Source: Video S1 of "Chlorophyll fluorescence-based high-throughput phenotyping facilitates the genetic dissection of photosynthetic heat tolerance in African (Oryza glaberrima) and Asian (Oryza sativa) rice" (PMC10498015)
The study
The authors use chlorophyll fluorescence imaging to screen photosystem II (PSII) heat responses in diversity panels of African (Oryza glaberrima) and Asian (Oryza sativa) rice.

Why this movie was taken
It illustrates the measuring procedure. Pieces about 4–4.5 cm long, cut from the third leaf of 4-week-old plants, lie in rows on damp filter paper over an aluminium sheet, under glass, on silicone heater mats inside a closed fluorescence imager. They are dark-adapted for 45 min before measuring. In the protocol the set temperature goes from 25 to 55 °C in 1 °C steps, with a 2 min hold before each measurement; the first and last frames here are labelled 30 °C and 45 °C. Colour is Fv/Fm, the maximum quantum efficiency of PSII; the bar runs from 0.65 (black) to 0.85 (red). The printed label is temperature, not time; no clock or length scale is printed. Which species or accession each piece comes from is not stated.

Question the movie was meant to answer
What are the Fv/Fm values of the leaf pieces at each temperature, and how do pieces compare with one another?

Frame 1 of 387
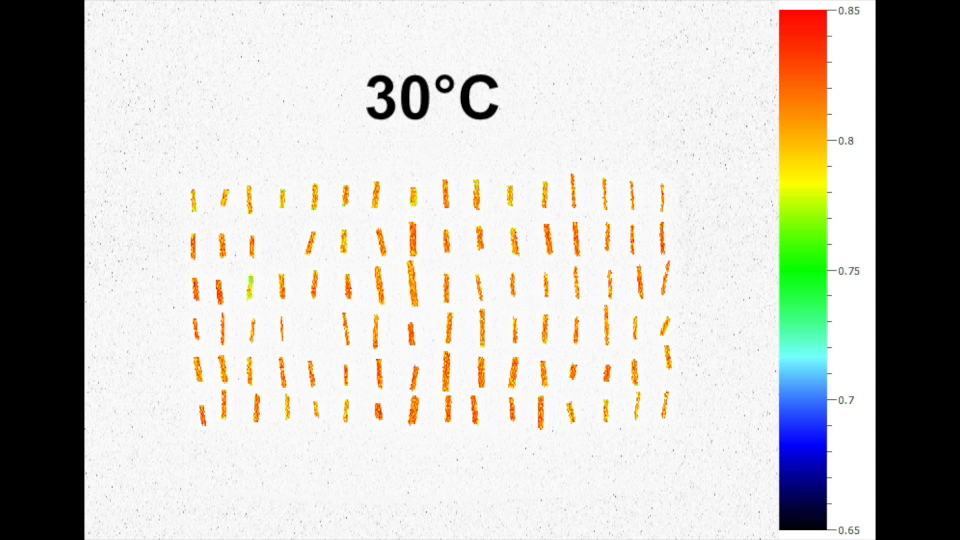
Each strip is a cut piece of rice leaf whose mesophyll chloroplasts still carry working photosystem II in their thylakoid membranes. Light captured by the antenna normally drives P680 to pass an electron to the quinone QA, while the oxygen-evolving manganese cluster refills P680 with electrons from water. After 45 min of darkness QA is oxidised and the centres are open, so fluorescence is minimal (Fo); a saturating flash closes them and fluorescence rises to Fm. Fv/Fm, (Fm − Fo)/Fm, therefore reports how efficiently open PSII centres can use absorbed light. It does not measure carbon fixation.

The warming will test how long this machinery holds. In other plants, heat loosens the manganese cluster, detaches antenna from PSII cores and makes thylakoid membranes more fluid, which raises Fo or lowers Fm.

At 30 °C, close to rice's normal growing range, PSII is essentially intact: nearly all pieces read about 0.80–0.82, typical of unstressed leaves, so cutting has not broadly damaged them. Only one piece, in the third row, stands apart at about 0.78. With no accession labels, its lower value could reflect genotype, leaf condition or handling; it says nothing yet about heat tolerance.

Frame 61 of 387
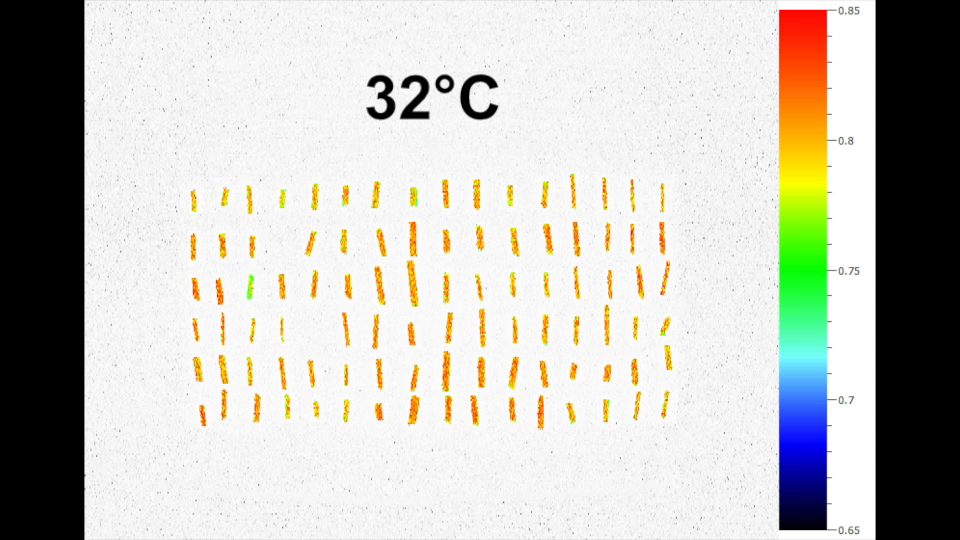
PSII is still working almost fully at 32 °C, but its efficiency has slipped slightly across the whole set. Most leaf pieces drop by about 0.005–0.01, to roughly 0.79–0.82. The piece that was already weakest falls to about 0.77, while the strongest pieces mostly keep their lead. Each temperature is shown as one held measurement, so the step between them says nothing about how fast PSII responds.

So small and widely shared a shift argues against centres being destroyed. Probably warming slightly lowers Fm by speeding heat loss from excited chlorophyll, or raises Fo because stromal reductants feed electrons into plastoquinone in the dark and leave some QA reduced, as proposed for darkened wheat leaves, though at about 40 °C and above (PMC4284753). The ratio alone cannot separate these, and time since cutting and repeated flashes advance along with temperature. The weak piece's low value predates this warming step, so it is not yet evidence of a heat-sensitive genotype.

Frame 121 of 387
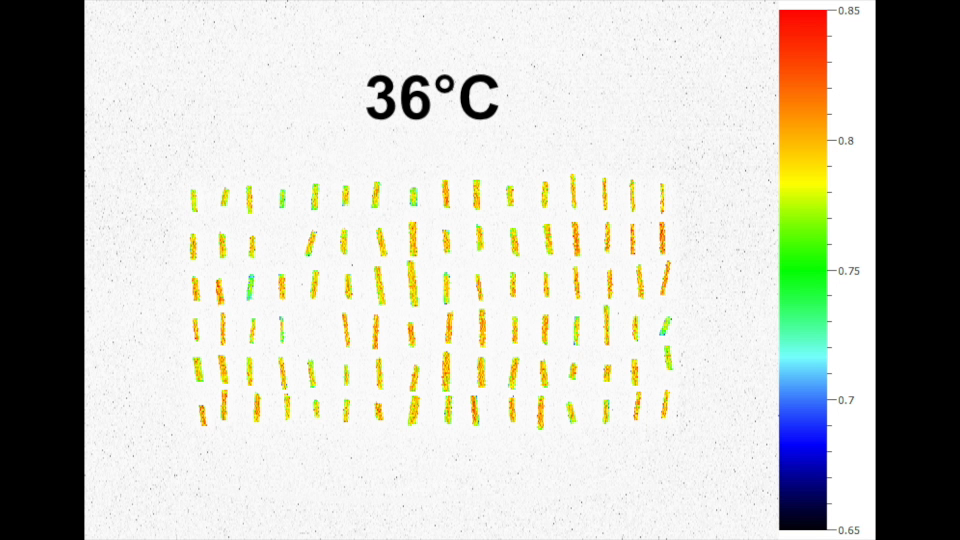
PSII efficiency is still high at 36 °C, but the leaf pieces have begun to respond unequally. Most slip by only about 0.01–0.02 from 32 °C, to roughly 0.78–0.80, with more of the loss between 34 and 36 °C than between 32 and 34 °C. The best hold near 0.81, while the originally weakest falls to about 0.75, lower at its margin. The piece ending the fourth row started among the majority, slipped from about 0.80 to 0.78 by 34 °C, and now reads about 0.76 with margins near 0.73, so a low starting value is not the only route to decline.

A shared shift still suggests altered energy use more than mass loss of centres. In other leaves, moderate heat can move LHCII antenna from PSII toward PSI, a shift triggered by reduction of the plastoquinone pool (PMC4284753), and either change can lower Fv/Fm; either could be happening here. Some margins and cut ends fall further, perhaps from wounding or drying, or from mixed edge pixels.

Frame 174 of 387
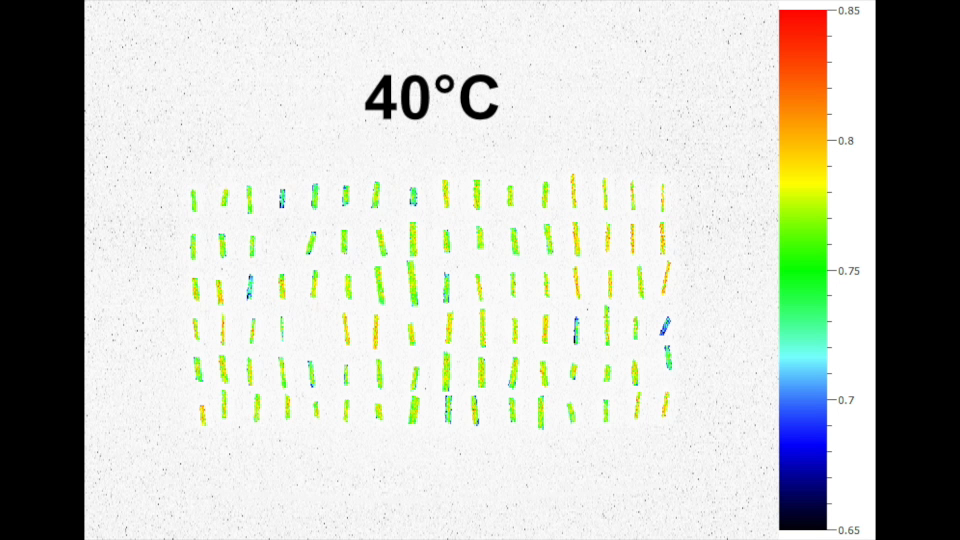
PSII is losing efficiency faster, and the leaf pieces are separating. Most slide from about 0.79–0.80 at 36 °C to 0.77–0.78 at 40 °C, with more of the loss between 38 and 40 °C. The piece ending the fourth row falls from about 0.76 to 0.69, overtaking the originally weakest piece, now near 0.71; another in that row also drops sharply to about 0.71, lowest along one long margin.

In the worst of these sensitive pieces Fo/Fm has risen from roughly 0.24 to 0.31, probably because some antenna is uncoupling from PSII cores or the manganese cluster is starting to fail. Dark reduction of QA could do the same: in wheat heated at 40 °C in darkness, stromal reductants are thought to over-reduce plastoquinone, and Fv/Fm falls within an hour (PMC4284753). The ratio cannot show which is happening, or whether the loss is reversible.

Low values often start at margins and cut ends, so wounding or drying may add to heat. Many of the best-holding pieces, near 0.79, sit at one end of the upper rows, which could reflect genotype or uneven heating across the mats. Equally good pieces toward the opposite end of the fourth row and in the far corner of the sixth mean position cannot be the whole explanation.

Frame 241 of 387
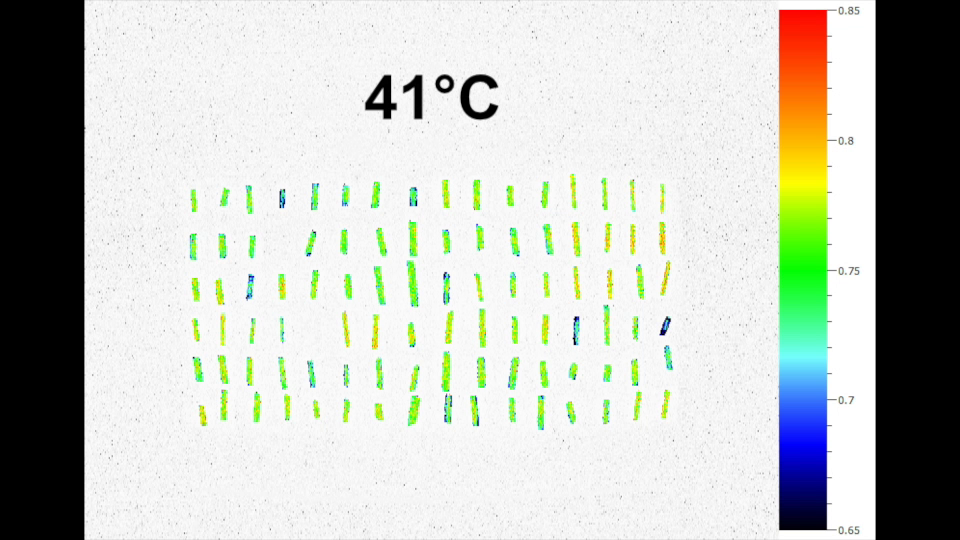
PSII efficiency is now failing unevenly within leaf pieces as well as between them. From 40 to 41 °C most pieces lose only about 0.01, to roughly 0.76–0.77. The piece ending the fourth row is low across its whole width, at about 0.67–0.69, with margins near the floor. The other sensitive piece in that row is split lengthwise: one side and margin lie near 0.67–0.68 while the rest still reads about 0.72. Two pieces in the first row, one more in the third and one in the sixth show similar low rims, deeper or wider than at 40 °C.

Where the rims read 0.65, Fo/Fm has reached at least 0.35. Marginal mesophyll is probably losing manganese clusters or antenna coupling first, perhaps because those cells are drier, damaged by handling or hotter. Mixed edge pixels may exaggerate this, but unchanging mixing would not make the rims deepen with temperature.

The worst piece lies next to one in the row above still near 0.79, so heating would have to differ sharply over a very short distance to explain both; genotype or leaf condition probably contributes.

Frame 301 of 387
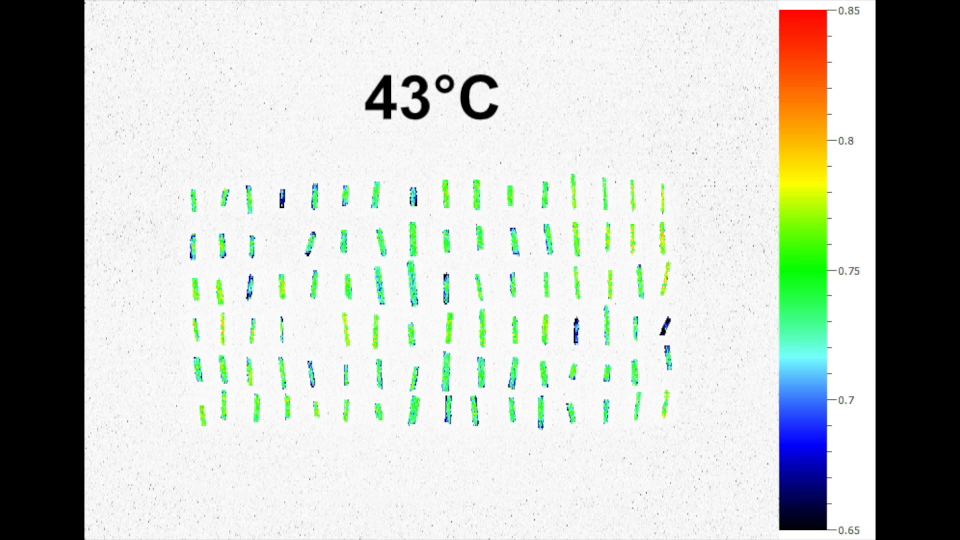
PSII is now weakening through the interior of some leaf pieces, not only at their margins. From 41 to 43 °C most pieces slip to about 0.73–0.75, and the second of these two degrees costs more than the first. Two broad neighbours in the third row fall from roughly 0.76 to 0.72–0.73 across their width. Such losses make edge pixels or cut-edge wounding an incomplete explanation. Low rims also deepen in more pieces, including three at one end of the second row, mostly between 42 and 43 °C.

Probably more mesophyll is nearing the temperature at which thylakoids lose antenna coupling and manganese clusters fail; in many leaves Fo climbs steeply around the mid-40s. Accumulated heating time may contribute, since each step adds exposure.

The piece ending the fourth row is now close to the 0.65 floor, so further loss there would be largely hidden. Some narrow pieces stay near 0.77–0.78, including ones far from the good pieces at one end of the upper rows, so position alone does not explain tolerance.

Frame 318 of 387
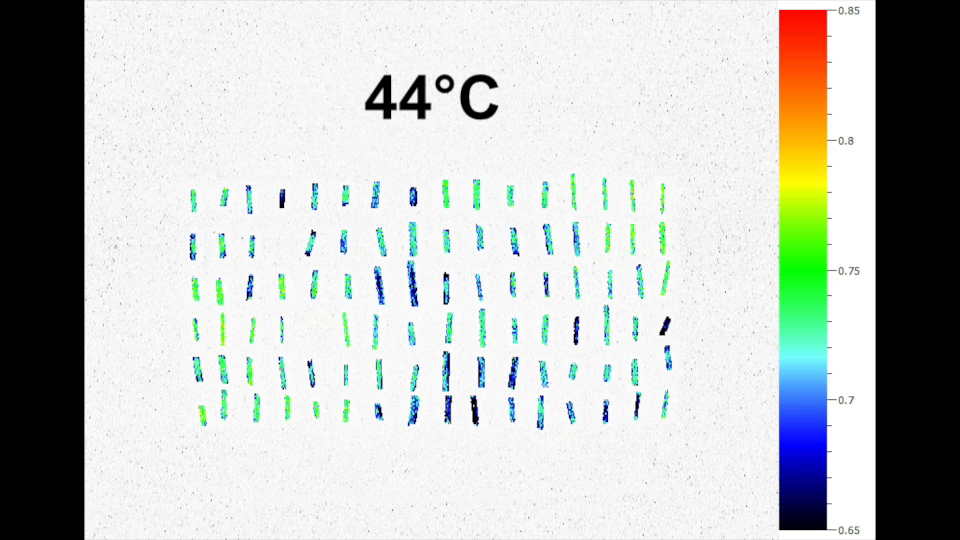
PSII is now failing much faster, as if many leaf pieces are reaching a breaking point. This one degree costs most of them about 0.02–0.03, to roughly 0.70–0.73, about as much as the previous two degrees together. One piece mid-way along the sixth row collapses from about 0.74 to close to the 0.65 floor across its whole width, and several others in that row fall to 0.66–0.70.

The two broad third-row neighbours drop to about 0.67–0.69, with interiors now about 0.01–0.02 lower than their margins. That reverses the rim-first pattern, so marginal drying cannot explain these losses; perhaps their centres touch the warm surface better.

At 0.68, Fo/Fm is 0.32, up from about 0.27. An abrupt rise fits antenna uncoupling and manganese-cluster loss better than a gradual shift in energy use, though Fm may also be falling. The best pieces still hold 0.75–0.77. Holders and failures form partial clusters, so uneven heating remains possible alongside genotype.

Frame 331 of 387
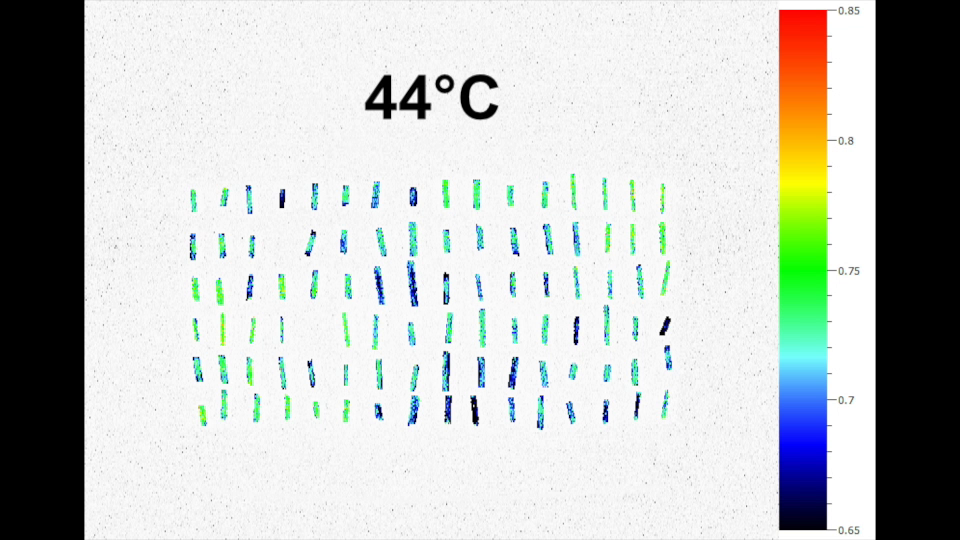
PSII shows no further change: every leaf piece keeps the Fv/Fm it had when 44 °C was first displayed, including the failed fourth- and sixth-row pieces and the best holders near 0.75–0.77. This is the same single measurement still on display, so the constancy does not mean that the photosystems have stabilised at 44 °C. During a real hold, manganese clusters and antenna coupling could go on failing, and only repeated measurements at one temperature would separate that time-dependent damage from the effect of the temperature itself.

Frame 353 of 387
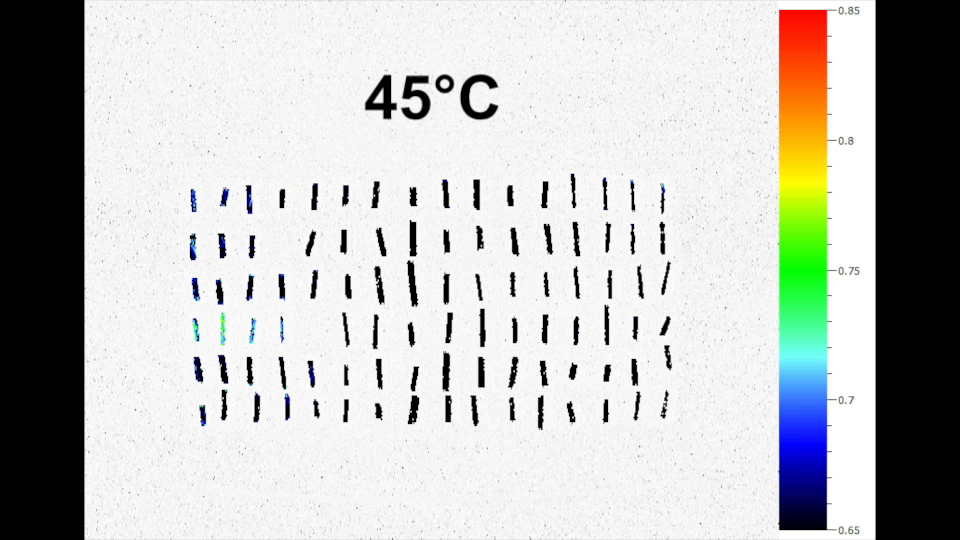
PSII efficiency breaks in almost every leaf piece within one degree. Most fall from about 0.70–0.73 at 44 °C to the 0.65 floor at 45 °C, so Fo/Fm is now at least 0.35 and the true depth of the loss is hidden. A break this sharp, after slower losses below 43 °C, would fit a cooperative failure: probably manganese clusters and antenna coupling give way together as thylakoid proteins and lipids lose their order.

Performance at 44 °C predicted the outcome only weakly. The best holders toward one end of the upper rows, about 0.74–0.75, drop by roughly 0.09–0.10 or more and keep only faint residual values at a few tips. The four pieces that stay highest are neighbours at the opposite end of the fourth row: one, already the best of all at 44 °C, still reads about 0.75, but another was below average then and now reads about 0.67. Several pieces at that end of other rows keep about 0.66–0.67.

That graded grouping makes uneven heating more likely. That end showed no advantage up to 42 °C and only a slight one at 44 °C, but near so steep a break a zone only slightly cooler could stand out. Related accessions placed together could look the same.

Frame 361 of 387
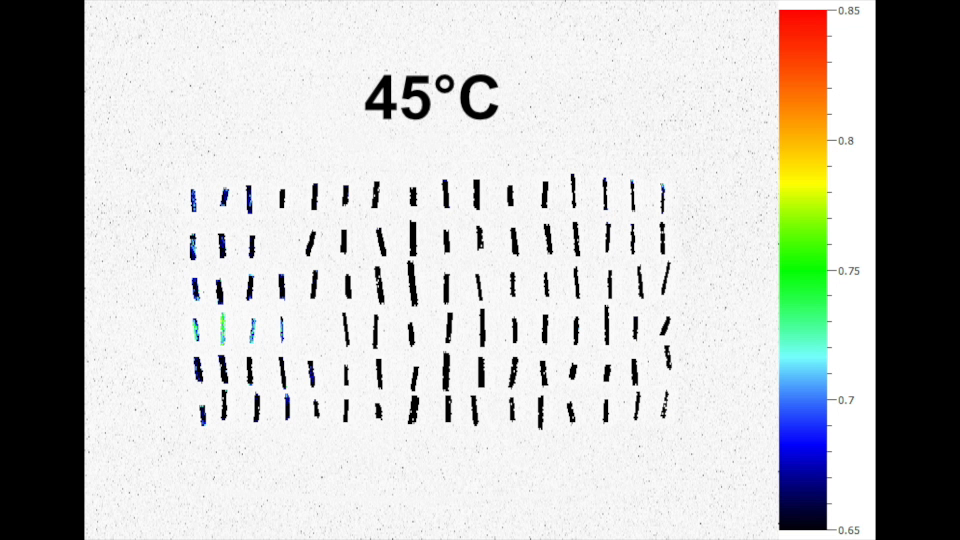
PSII efficiency shows no further change: the same 45 °C measurement is still displayed, with the four fourth-row neighbours keeping the highest values and nearly all other leaf pieces at or near the floor. This says nothing about whether PSII would stabilise, decline further or recover at this temperature.

The floor is only the bottom of the scale, not the end of PSII function. A piece there could still have many PSII centres separating charge at, say, 0.60, or could have almost none. The best holders from 44 °C that reached it lost about 0.10 or more, so their break is real, but pieces that started near 0.70 may have lost only slightly more than 0.05. A cooperative failure of manganese clusters and antenna coupling therefore remains probable rather than shown; separate Fo and Fm values, and the protocol's hotter steps, would test it.

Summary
In each rice leaf piece, dark-adapted photosystem II takes electrons from water at its manganese cluster and passes them to QA; Fv/Fm reports the maximum efficiency of this step. The printed temperature is the only clock, and playback gives no rates. At 30 °C (frame 1) most pieces read about 0.80–0.82, so PSII was essentially intact. By 36 °C (frame 121) most had slipped to 0.78–0.80, perhaps through altered energy use or dark reduction of QA. They reached about 0.77–0.78 at 40 °C (frame 174) and 0.73–0.75 at 43 °C (frame 301), with sensitive pieces far lower, some losing efficiency first at their margins. Losses steepened at 44 °C (frames 318–331), spreading through interiors. At 45 °C (frames 353–361) nearly all pieces lay at or near the 0.65 floor, except chiefly four fourth-row neighbours. Antenna uncoupling and manganese-cluster loss probably contributed to the late break, but the ratio cannot prove either, or show whether PSII could recover.

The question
Partly answered. Most pieces read about 0.80–0.82 at 30 °C (frame 1), 0.78–0.80 at 36 °C (frame 121), 0.73–0.75 at 43 °C (frame 301) and 0.70–0.73 at 44 °C (frame 331), then 0.65 or below at 45 °C (frame 361). Pieces differ: the one ending the fourth row fails before 44 °C, a few hold about 0.75–0.76 at 44 °C, and the second piece at the opposite end of that row, the best at 44 °C, stays near 0.75 at 45 °C. These are colour readings, good to about 0.01. Values below 0.65 are hidden, 46–55 °C is absent, and unlabelled accessions prevent any comparison of genotypes or species.

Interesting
First, rank at 44 °C predicts rank at 45 °C only weakly: most upper-row pieces that were among the best drop to the floor, while values above it persist mainly along one side of the array, in pieces that ranged from best to below average, and at a few outer tips. That side had no advantage up to 42 °C and only a slight one at 44 °C. A slightly cooler mat edge, visible only near the steep break, is a likely cause, though genotype could contribute. Randomised replicates with leaf-surface thermal imaging would test this.

Second, decline takes two forms: a few pieces fall early, most break late. Starting value predicts this poorly: the initially weakest piece still shows traces above the floor at 45 °C, while some pieces that began higher failed by 43 °C. Different weak points in PSII are possible, with low confidence. Separate Fo and Fm curves and oxygen evolution would help.

Third, some pieces lose efficiency at margins first, but two broad third-row pieces end up about 0.01–0.02 lower in their interiors than at their margins at 44 °C. Drying, wounding or uneven contact could explain this, with moderate confidence. Compare sealed, pressed and intact leaves while mapping temperature and water content.

